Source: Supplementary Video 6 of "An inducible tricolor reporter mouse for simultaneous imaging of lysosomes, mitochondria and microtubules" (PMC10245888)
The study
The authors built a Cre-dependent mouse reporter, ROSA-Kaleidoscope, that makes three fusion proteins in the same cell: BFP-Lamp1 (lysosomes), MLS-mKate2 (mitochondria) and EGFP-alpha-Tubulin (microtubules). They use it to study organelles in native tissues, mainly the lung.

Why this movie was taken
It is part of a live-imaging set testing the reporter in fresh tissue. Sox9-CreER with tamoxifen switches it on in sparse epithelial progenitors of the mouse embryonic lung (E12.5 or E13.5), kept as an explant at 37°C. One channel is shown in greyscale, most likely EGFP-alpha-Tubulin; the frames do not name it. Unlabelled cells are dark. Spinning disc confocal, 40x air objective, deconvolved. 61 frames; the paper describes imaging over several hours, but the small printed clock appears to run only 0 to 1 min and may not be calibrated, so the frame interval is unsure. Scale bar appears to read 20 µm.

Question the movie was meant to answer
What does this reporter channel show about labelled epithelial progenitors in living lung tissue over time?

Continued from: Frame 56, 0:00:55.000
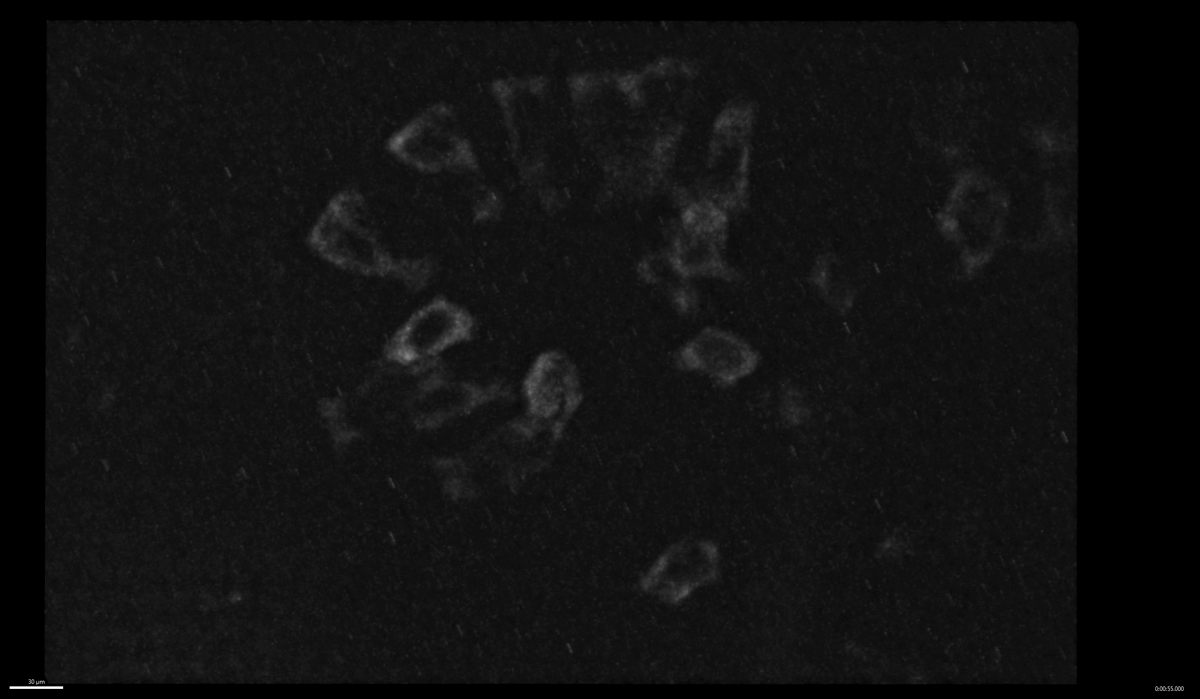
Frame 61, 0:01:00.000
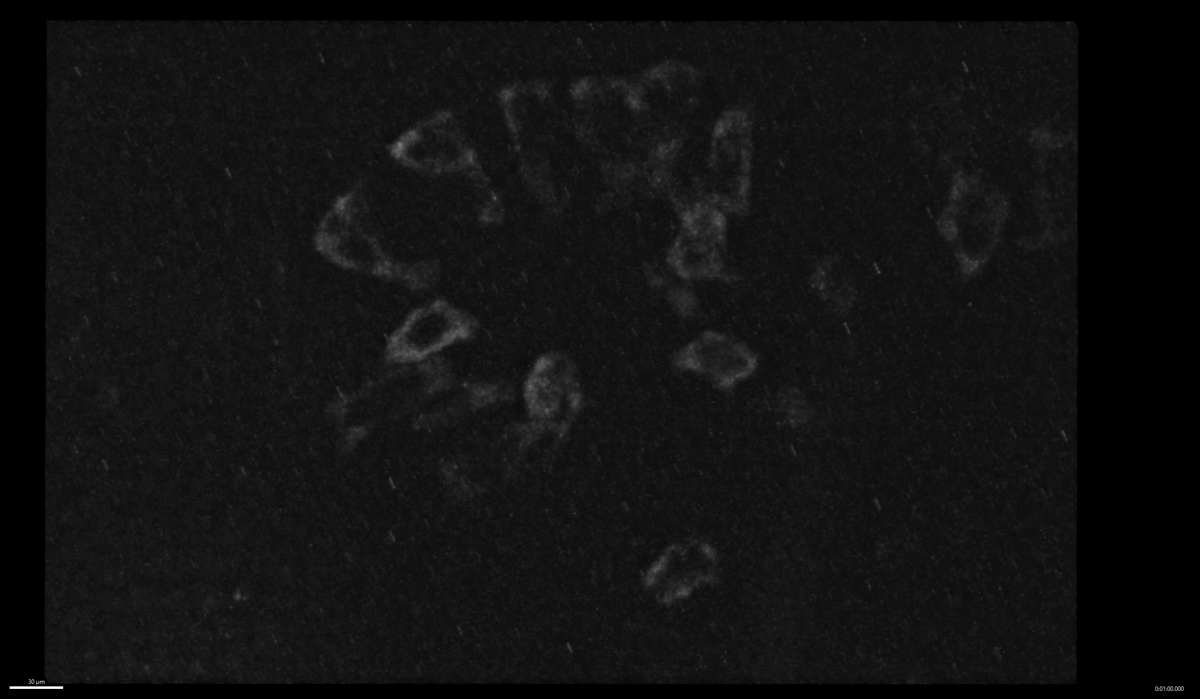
The progenitors end the movie still columnar and in interphase, while the bud wall makes another small inward shift. Cells of the far arc and adjoining side move lumenward by a few percent of a cell's height, late in the interval again, and the opposite wall stays almost still, so local tissue strain remains the best explanation.

In the bent cell, a thin tubulin-containing neck again joins the nucleus-bearing body to its inner tip. This confirms that the cell was not severed and keeps its reach toward the lumen. Elsewhere, dark nuclei become clearer in the far arc and the star-shaped cell, while the cluster beneath the oval cell fades, probably because tissue tilt is changing which level of each cell is in focus.

The rounded cell stays compact and mottled beside its dark gap, with no spindle, furrow or daughters. Division is therefore not shown anywhere in the movie, although sparse labelling and a single plane could miss it. Tubulin signal is down to about a fifth of its starting level, by a similar factor in cells inside and outside the bud, which fits bleaching. Most cell outlines persist, but free tubulin would draw the same outlines, so the movie cannot measure how much microtubule polymer is left.

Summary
Sox9-lineage progenitors form the wall of an embryonic lung bud, each normally reaching from an outer basal side to the lumen. Sparse EGFP-alpha-Tubulin expression fills the cytoplasm and leaves interphase nuclei dark. From 0:00 to 1:00 on the printed clock, which may not be real time, most cells stay elongated with dark nuclei. By 0:07 the bent cell shows a basal nucleus above a thin process toward the lumen, and that arrangement lasts to the end. The far-arc wall shifts inward and back by 0:07. From about 0:15 the bud slowly narrows, faster after 0:39, as the side wall and adjoining arc move lumenward while the opposite wall barely moves; the distance between the two walls falls about 3% by 0:39 and 8% by 1:00. Local tissue strain or tilt fits this better than individual migration. One cell bordering the lumen looks rounded and tubulin-filled by 0:23, partly because a neighbour's process merges with its outline, but shows no spindle, furrow or daughters by 1:00. Signal falls to about a fifth, by a similar factor in cells inside and outside the bud. Bleaching is the likely main cause, because lysosomes in the companion recording of the same cells fade much less, so the cells have not simply left focus.

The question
The movie answers it partly. It shows that the reporter reveals single-cell shape, thin processes and nuclear position in living epithelium, most clearly at 0:00 and 0:07, and that most of these shapes can be followed to 1:00. It also shows neighbours moving together (0:47 and 1:00 against 0:23). It does not resolve single microtubules, so it cannot separate polymer from free tubulin or report microtubule dynamics, and it shows no completed division; the rounded cell at 0:23 and 0:47 remains ambiguous. The fading signal, single plane and uncertain frame interval prevent rates from being measured. Absolute distances are unsafe as well: the printed bar appears to read 30 µm, which would make nuclei 25 to 33 µm long. The frames carry no channel label, but the companion lysosome, mitochondria and merged recordings show the same field, and this channel matches the microtubule signal in the merge.

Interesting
First, the rounded cell stays compact beside the lumen without dividing (0:23–1:00). It could be arrested in mitosis, preparing for extrusion, or an interphase cell sliced off-centre. Around 0:42–0:47, companion mitochondria line its rim around a dimmer centre, which fits either a nucleus near the plane or a spindle region that excludes them. Confidence in the persistence is moderate, in any cause low. Z-stacks with a DNA dye, then phospho-histone H3 and cleaved caspase-3 staining, would separate these.

Second, one side of the bud wall moves inward while the other stays still (0:39–1:00). A fluorescent speck just outside that wall, seen in the companion mitochondrial recording, moves with it, so the motion probably extends beyond the epithelium. Lumen pressure loss, uneven mesenchymal pull or explant settling could do this; the early reversible shift might instead be airway peristalsis, which occurs in embryonic lung (PMC4493131). Confidence is fairly high for the coordinated shift, low for its cause. Fiducial beads, volumetric imaging and myosin inhibition would help.

Third, the bent cell's nucleus stays basal from 0:07 to 1:00, with no visible travel toward the lumen. In embryonic lung, nuclei lie along the whole apicobasal axis and are thought to move along it with the cell cycle (PMC8570695). This cell may be in a phase with little nuclear migration, or the recording may be too short. Confidence is moderate for position, low for meaning. A FUCCI reporter with calibrated timing would test this.

